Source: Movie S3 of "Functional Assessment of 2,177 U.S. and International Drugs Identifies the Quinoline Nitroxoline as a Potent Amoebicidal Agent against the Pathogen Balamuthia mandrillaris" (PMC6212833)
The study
The authors screen clinically approved drugs for activity against B. mandrillaris, an amoeba that infects the human brain, and test a candidate on amoebae, human cell lines and slices of primary human brain tissue. The amoeba has a trophozoite form (pleomorphic, elongated or rounded, often with branched pseudopodia) and a cyst form (spherical, generally smaller, sometimes with visible layers).

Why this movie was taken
It is the infected condition without drug in the brain slice model. Cortical slices 300 µm thick were inoculated with 10,000 trophozoites in medium with vehicle only (DMSO); the medium below the insert was replaced at 20 h. The field was taken at the edge of the slice, 4 days after inoculation. Bright-field time-lapse, single panel, no fluorescent marker; colours carry no label information. The printed clock runs from 0 to 600 seconds, 61 frames, about 10 s apart. Scale bar 200 µm.

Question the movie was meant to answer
Without drug, what do the amoebae and the tissue at the slice edge look like 4 days after inoculation, and what, if anything, changes over 10 min?

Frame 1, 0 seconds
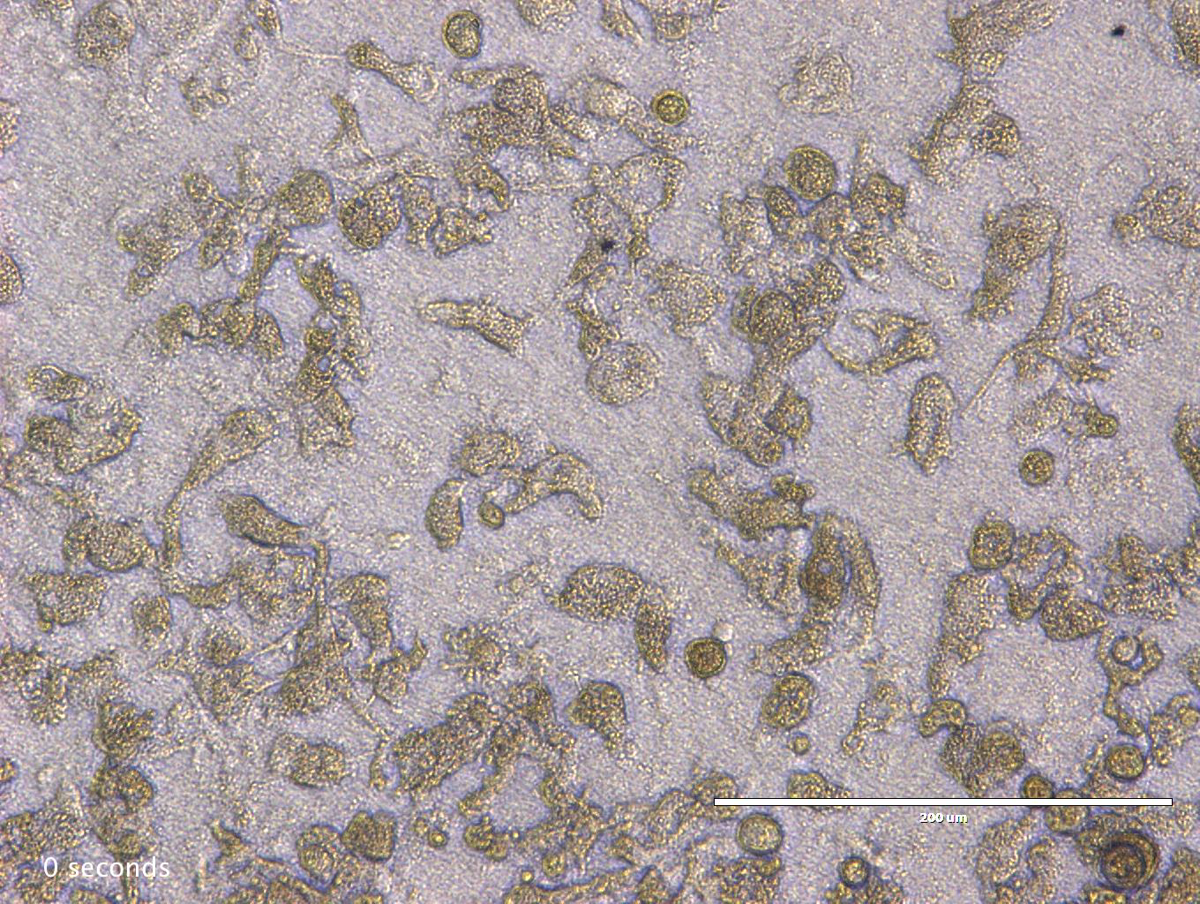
Without drug, *Balamuthia* trophozoites hold the edge of this human cortical slice as a dense population, four days after 10,000 were added. Trophozoites are the feeding, dividing form. In other work, they crawl on pseudopodia, attach to human neural cells, take up their contents and clear them, leaving branched trophozoites in the emptied area (PMC9235117); under stress they can encyst inside a layered wall. The slice supplies neurons, glia and matrix as prey and substrate, so this vehicle control shows what the parasite does when nothing restrains it.

Most cells have trophozoite form: granular bodies tens of micrometres long, some broad or rounded, others drawn into narrow necks and branched extensions, as in the close-up, where two taper into long processes. One bears fine radiating projections. Many touch or overlap in clusters and chains. A minority are compact, smooth-edged spheres, some 15–20 µm across and a few with concentric outlines, consistent with cysts, although a rounded trophozoite could look similar without a marker. Smaller ringed bodies, about 10 µm, could instead be rounded host cells; near the lower right, an amoeba's forked process almost encircles one.

No continuous sheet of tissue is recognisable here. In the same study's film of an uninfected slice at day 4, a dense sheet of cells ends in a sharp edge at the same magnification. Loss of host tissue is therefore the likeliest reading, although this single field cannot show when or how it went, and amoebae spreading beyond a remaining margin would also leave no sheet in view.

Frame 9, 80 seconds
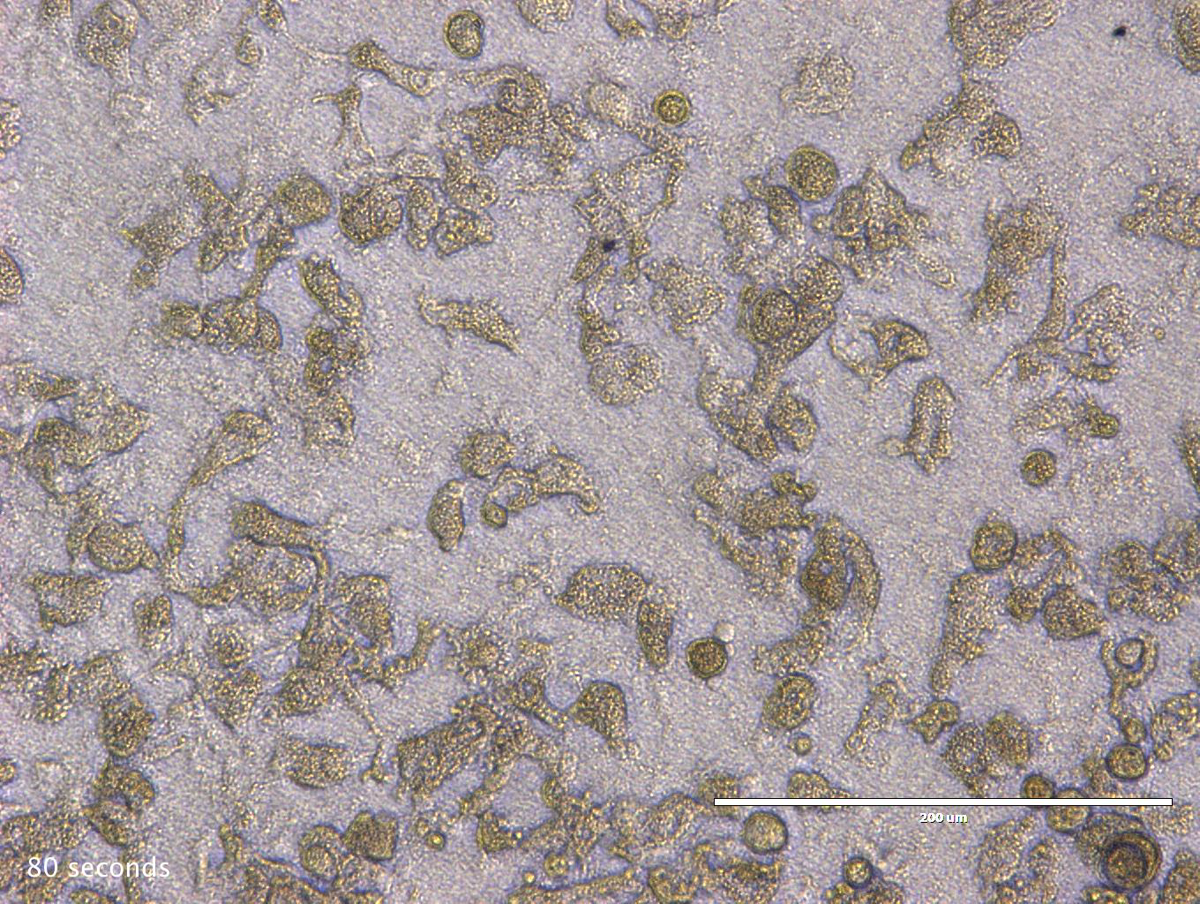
The trophozoites are alive and actively remodelling their surfaces, but over 80 seconds most of them change shape more than position. The long tail in the close-up thins toward its tip but keeps its length and its contact with a process below, so it has not yet retracted, while the cell beneath the finger-shaped neighbour pushes out a small blunt lobe. A ragged group next to a large sphere draws in its extensions and becomes more compact. Near the upper margin, two granular bodies stay joined by a neck only about 2–3 µm wide, which neither breaks nor clearly thins; it could be a stretched contact between neighbours or the waist of one long cell.

Near the lower right, the two arms of a forked process draw in more closely around a ringed body. This looks like a cell being held or probed, perhaps the start of feeding, but the body is not taken in.

Extension and withdrawal at this speed fit actin assembly at new pseudopodia and actomyosin contraction where processes retract, though neither is labelled here. No engulfment is evident. The larger compact spheres keep their outline and place, which supports the cyst reading without proving it, since a resting or dead rounded cell would also stay still.

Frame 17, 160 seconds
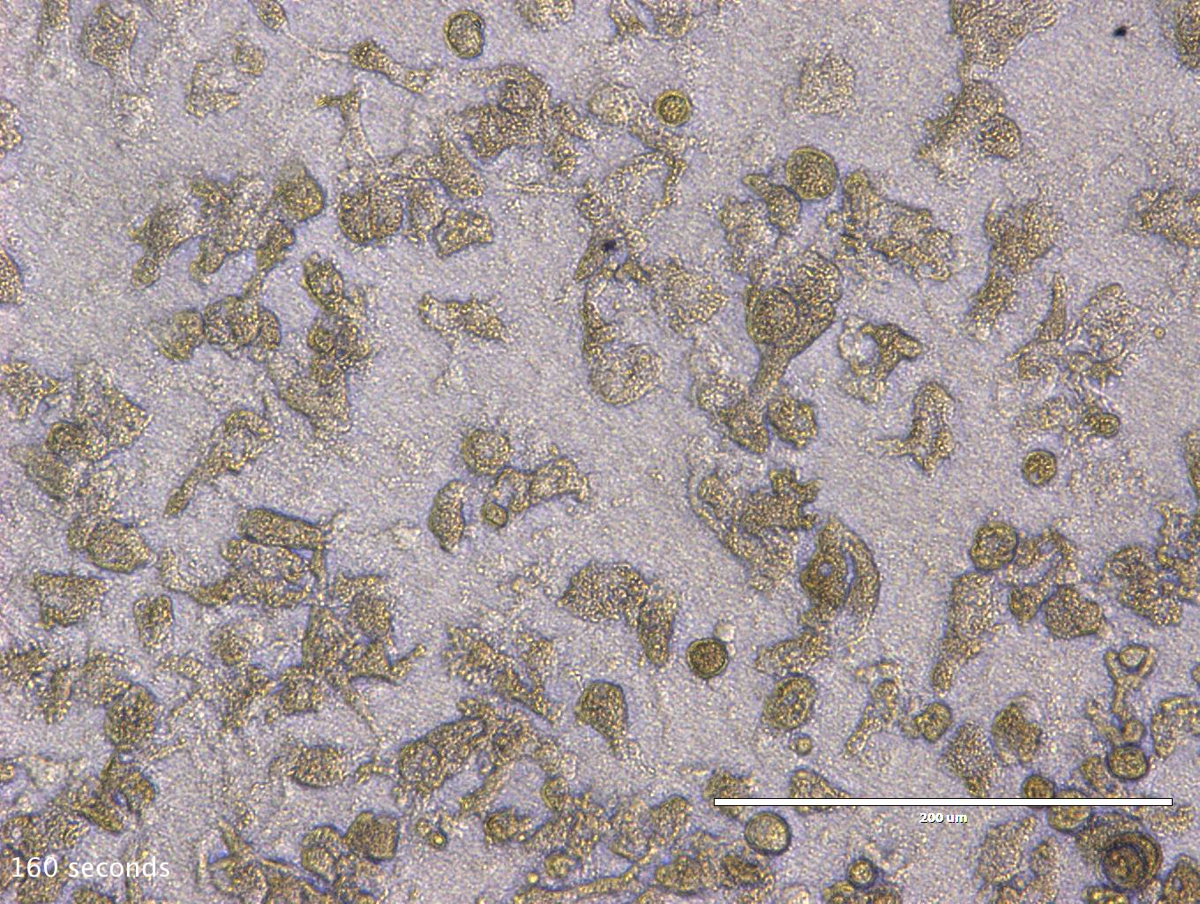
The trophozoites are now breaking some of their contacts and making new extensions, so this is active crawling and probing, although few cells have travelled a full body length. The long-necked cell in the close-up lets go of the process below it about 90–100 seconds into the movie, then withdraws its tail by roughly 20 µm in the next minute, while its broad end hardly moves. Retraction that waits for release suggests that adhesion, more than contraction alone, had held the tail out. Below it, strands linking clustered amoebae thin and one branched body becomes more angular, as if under tension. Actomyosin contraction with loss of adhesion would explain this, but is inferred.

Elsewhere, the ragged cell or group beside the large sphere re-extends by 10–15 µm on the side away from the sphere, and two touching bodies near the lower right begin to pull apart; nothing shows whether these had recently divided.

Several smooth spheres stay fixed, but one rounded body becomes angular. The ringed body in the forked process looks triangular as the arms holding it become thinner and straighter: it is probably squeezed or partly overlaid by them, so it is a soft body in an amoeba's grip more likely than a walled cyst. No engulfment is visible.

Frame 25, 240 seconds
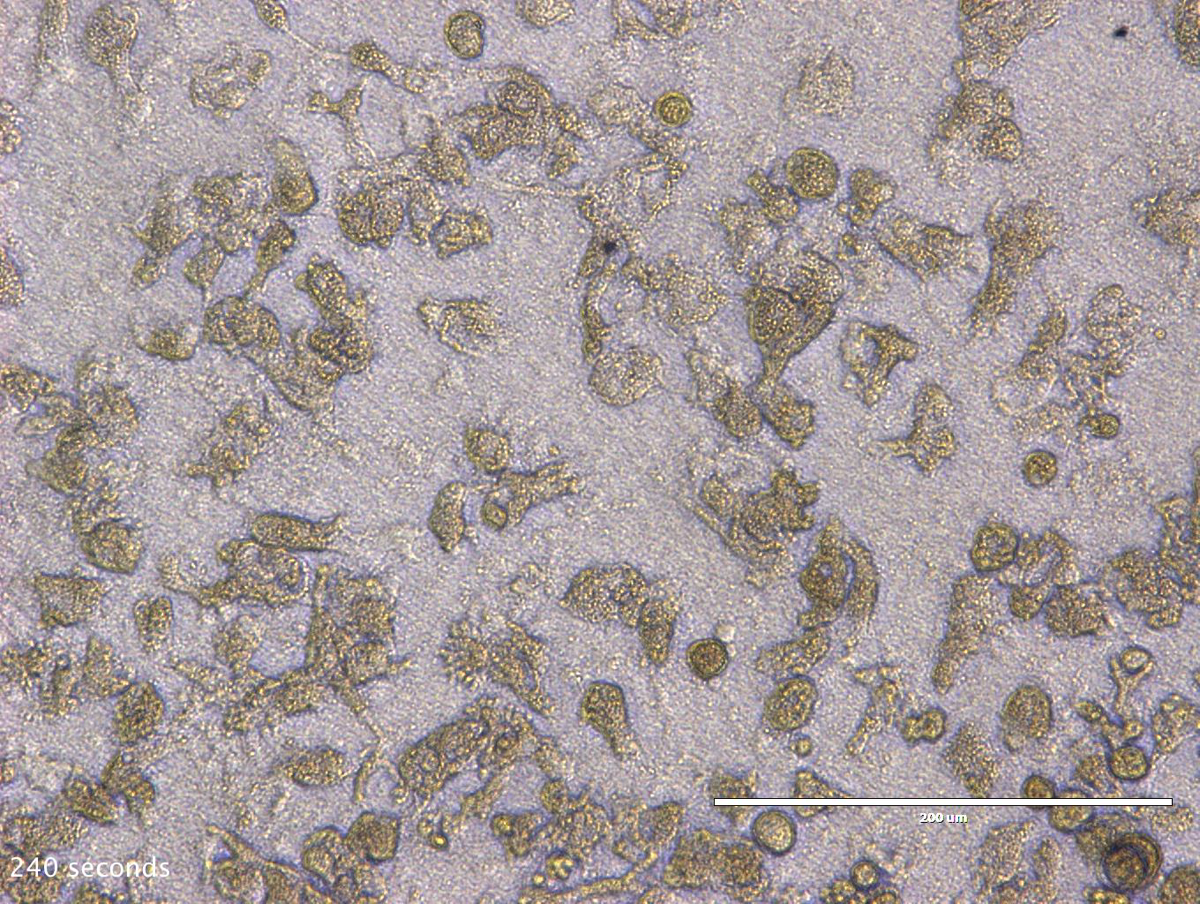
The trophozoites keep pulling in long processes and breaking contacts while they put out new surface elsewhere. In the close-up, the upright strand that reached the finger-shaped cell loses contact midway through the interval and its tip draws back about 10 µm, as its parent cluster also pulls in a side spike. The long-necked cell finishes most of its tail withdrawal and ends compact and lobed. Contraction and loss of adhesion remain the likely cause.

The ragged mass beside the large sphere resolves into two bodies: a small lobed cell stays at the sphere while a broader one moves off. Since several overlapping bodies were already present there at the start, separation of neighbours explains this better than division. Near the lower right, a rounded amoeba frees itself from its neighbour and crawls away.

A rounded cell parts from its chain and flattens, with a pale, granule-poor margin beside it; a similar thin fan appears next to a clustered cell farther right. These are probably clear, actin-rich pseudopodia that exclude granules. Another trophozoite spreads a crown of short projections.

The fork around the ringed body opens into a V as its arms thin and shorten, and the body looks rounder again, which fits a soft object being released. Several smooth spheres stay fixed. A round profile within the large flask-shaped cell becomes wedge-like; ingested material, an overlapping cell or internal movement could each explain it, so feeding is not established.

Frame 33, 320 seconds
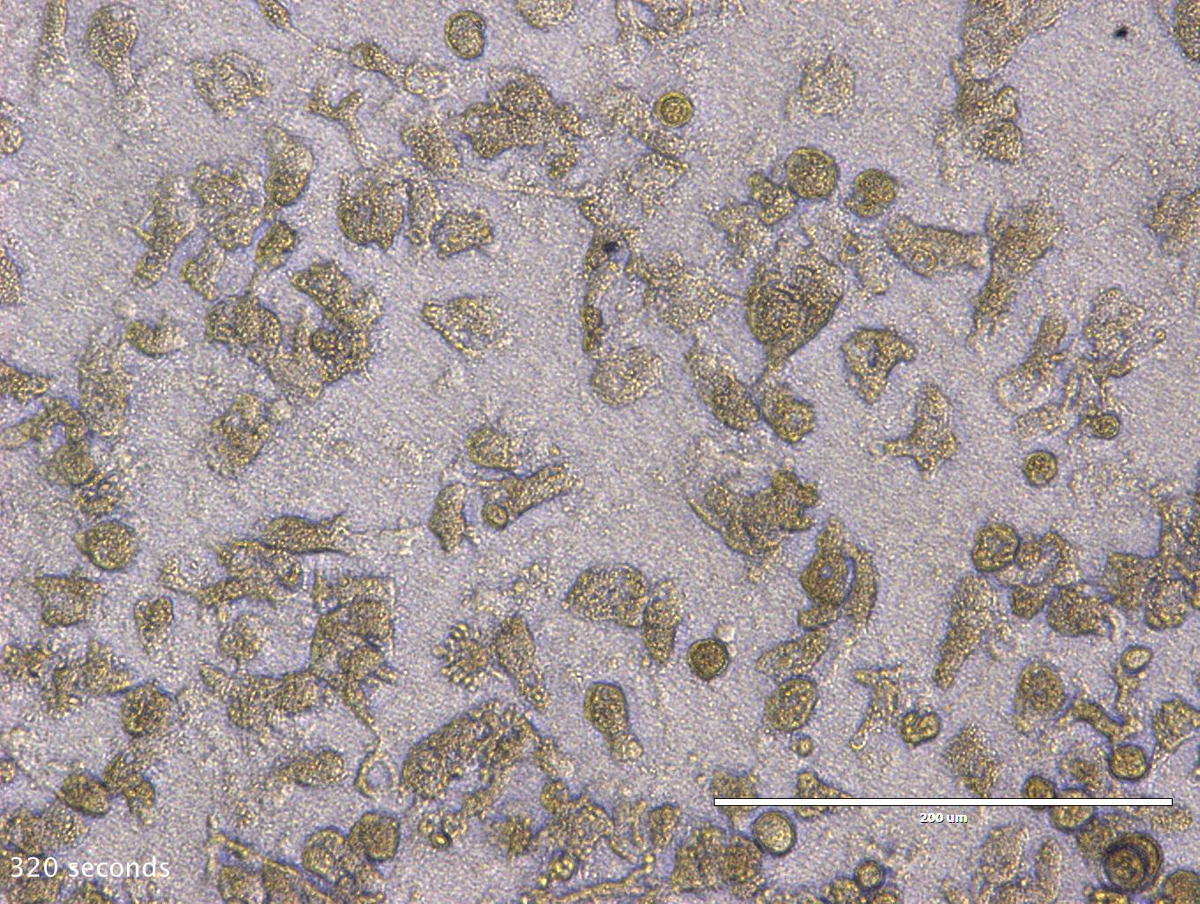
The trophozoites now show that they can round up within about a minute, so a spherical outline alone cannot identify a cyst. The lobed cell just right of the large sphere draws in its corners and becomes a smooth sphere by the end of the interval. A cell at the left rounds in much the same way. Cortical actomyosin tension with loss of adhesion could probably do this; building a cyst wall takes far longer in other work. This weakens my use of still, round outlines as evidence for cysts, although several small, sharply ringed spheres remain fixed.

Other cells keep crawling or probing. The rounded amoeba that broke free near the lower right travels about 10 µm in these 80 seconds, showing that some cells do cross open ground. Near it, the forked process withdraws from the ringed body until only its tips touch the underside, so what looked like a grip is being given up.

In the close-up, the fine thread between the finger-shaped cell and its right-hand neighbour, faint since the start, stands out more clearly and ends in a small pale spread. It could be a filopodium-like process or a strand pulled taut; its origin is unclear. The crowned cell's projections become thicker and blunter, while the adjoining cell narrows. The clustered body above pulls in its tapered underside. No engulfment or lysis is visible.

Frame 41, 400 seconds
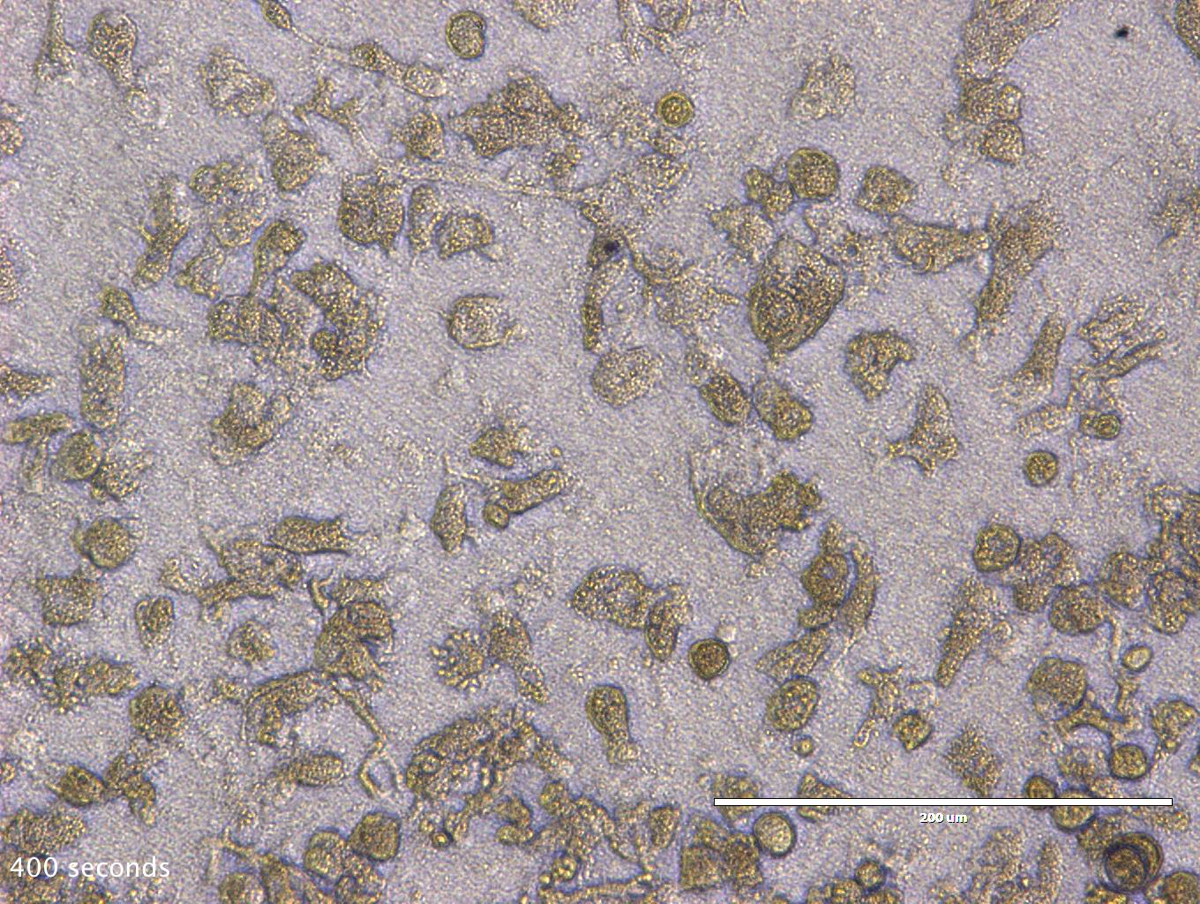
The trophozoites are rounding up and re-spreading on a timescale of about a minute, so rounding here is a reversible contractile state. The lobed cell beside the large sphere, which had just become smooth, is angular again by 400 seconds. That rules out a completed cyst wall in this cell; probably cortical tension eased and the cell regained adhesion. Meanwhile, a pointed cell in the central clearing contracts into an oval with a pale fringe.

Elsewhere, crawling continues through opposing movements. The large flask-shaped cell draws in its tapered tail and separates from the cells below, while a clustered amoeba spreads a thin, granule-poor sheet to one side, probably an actin-rich lamella. In the close-up, a crowded group loosens: one body becomes more compact and a lower neighbour pulls clear, leaving a long process extending from the compact body. Beside the finger-shaped cell, the thread fades while its pale spread remains, so whether it was a filopodium or a taut strand is still open.

The forked process near the lower right loses its last contact with the ringed body by about 370 seconds and shrinks to a stump, leaving the body free and whole. This long embrace therefore ended in release; a poor prey item, a failed uptake or simple adhesion during crawling could each explain it.

Several other small ringed spheres remain unchanged, and no engulfment is evident.

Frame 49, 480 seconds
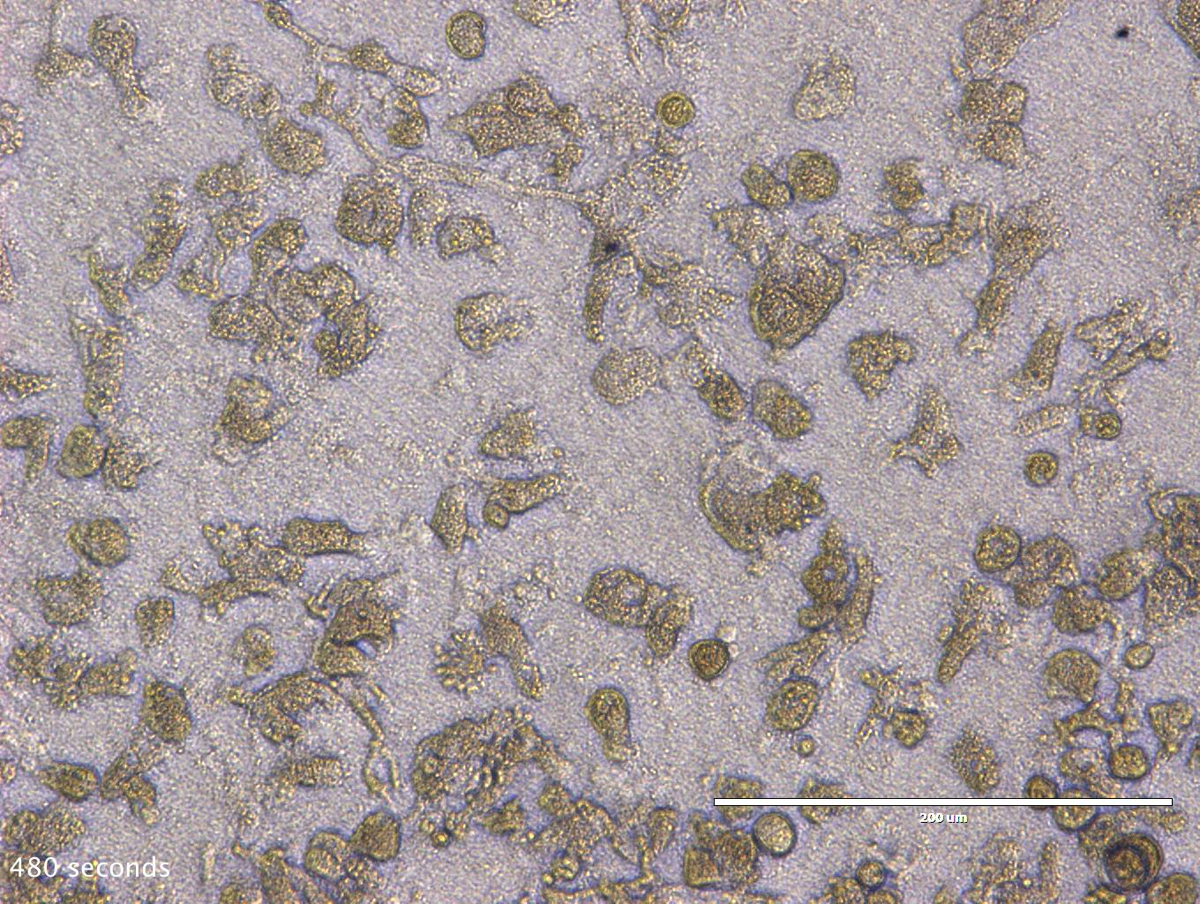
The trophozoites keep cycling between contraction and spreading, mostly without leaving their places. A rounded cell at the lower left stays compact through the first half of the interval, then becomes angular and joins a tapering extension toward the cell below. The ragged cell on the left of the large sphere does the opposite, losing its corners and becoming smooth. This second pair of opposing changes supports rounding as a reversible contractile state.

In the close-up, a slender process reaching across to a neighbour disappears by mid-interval, probably withdrawn. A small cell spreads a pale rim around a compact granular centre, probably an actin-rich lamella advancing on all sides. The recently contracted oval in the clearing opens into a crescent; a feeding cup could look like this, but no prey is visible inside, so a retracting or folding edge is equally possible.

Small ringed spheres remain unchanged, consistent with cysts. No lysis is evident.

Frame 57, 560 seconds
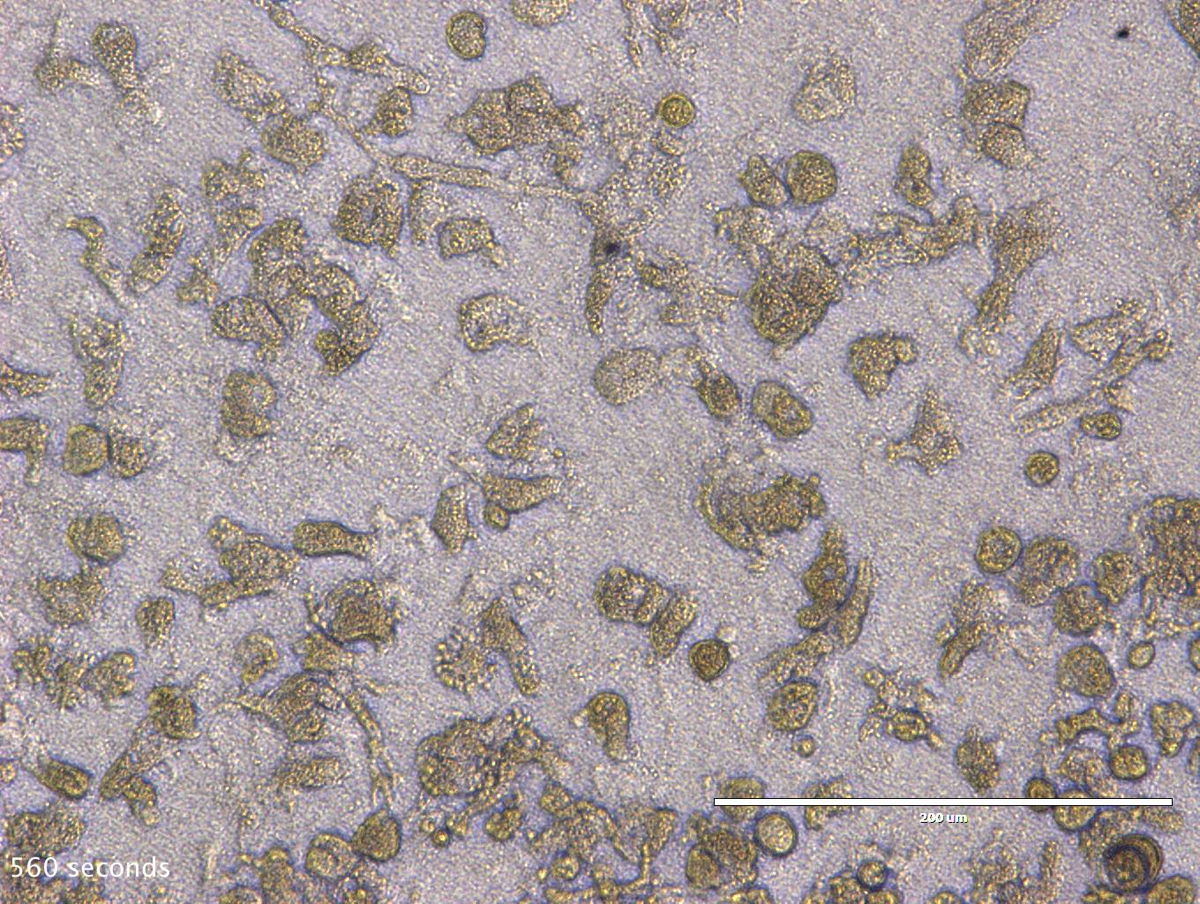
The trophozoites continue to redistribute their cytoplasm between thin processes and compact bodies. In the long branched strand along the upper part of the field, the granular material straightens and thickens over one stretch, while the stretch behind it thins to a thread. Contraction or cytoplasmic streaming along the process could do this, leaving a tether that is still attached.

The cell left of the large sphere, smooth at 480 seconds, regains its corners, so its rounding too was reversible. The opposite occurs at the left of the close-up, where a ragged amoeba gradually draws in its fringe and rounds up against its neighbour.

The crescent in the clearing fills out into a broad, rimmed cell, and another notched cell in the close-up closes to a rounded outline. With no prey seen entering either, refolding or re-spreading of the margin explains this better than a feeding cup.

Small ringed spheres stay unchanged, and no lysis is visible.

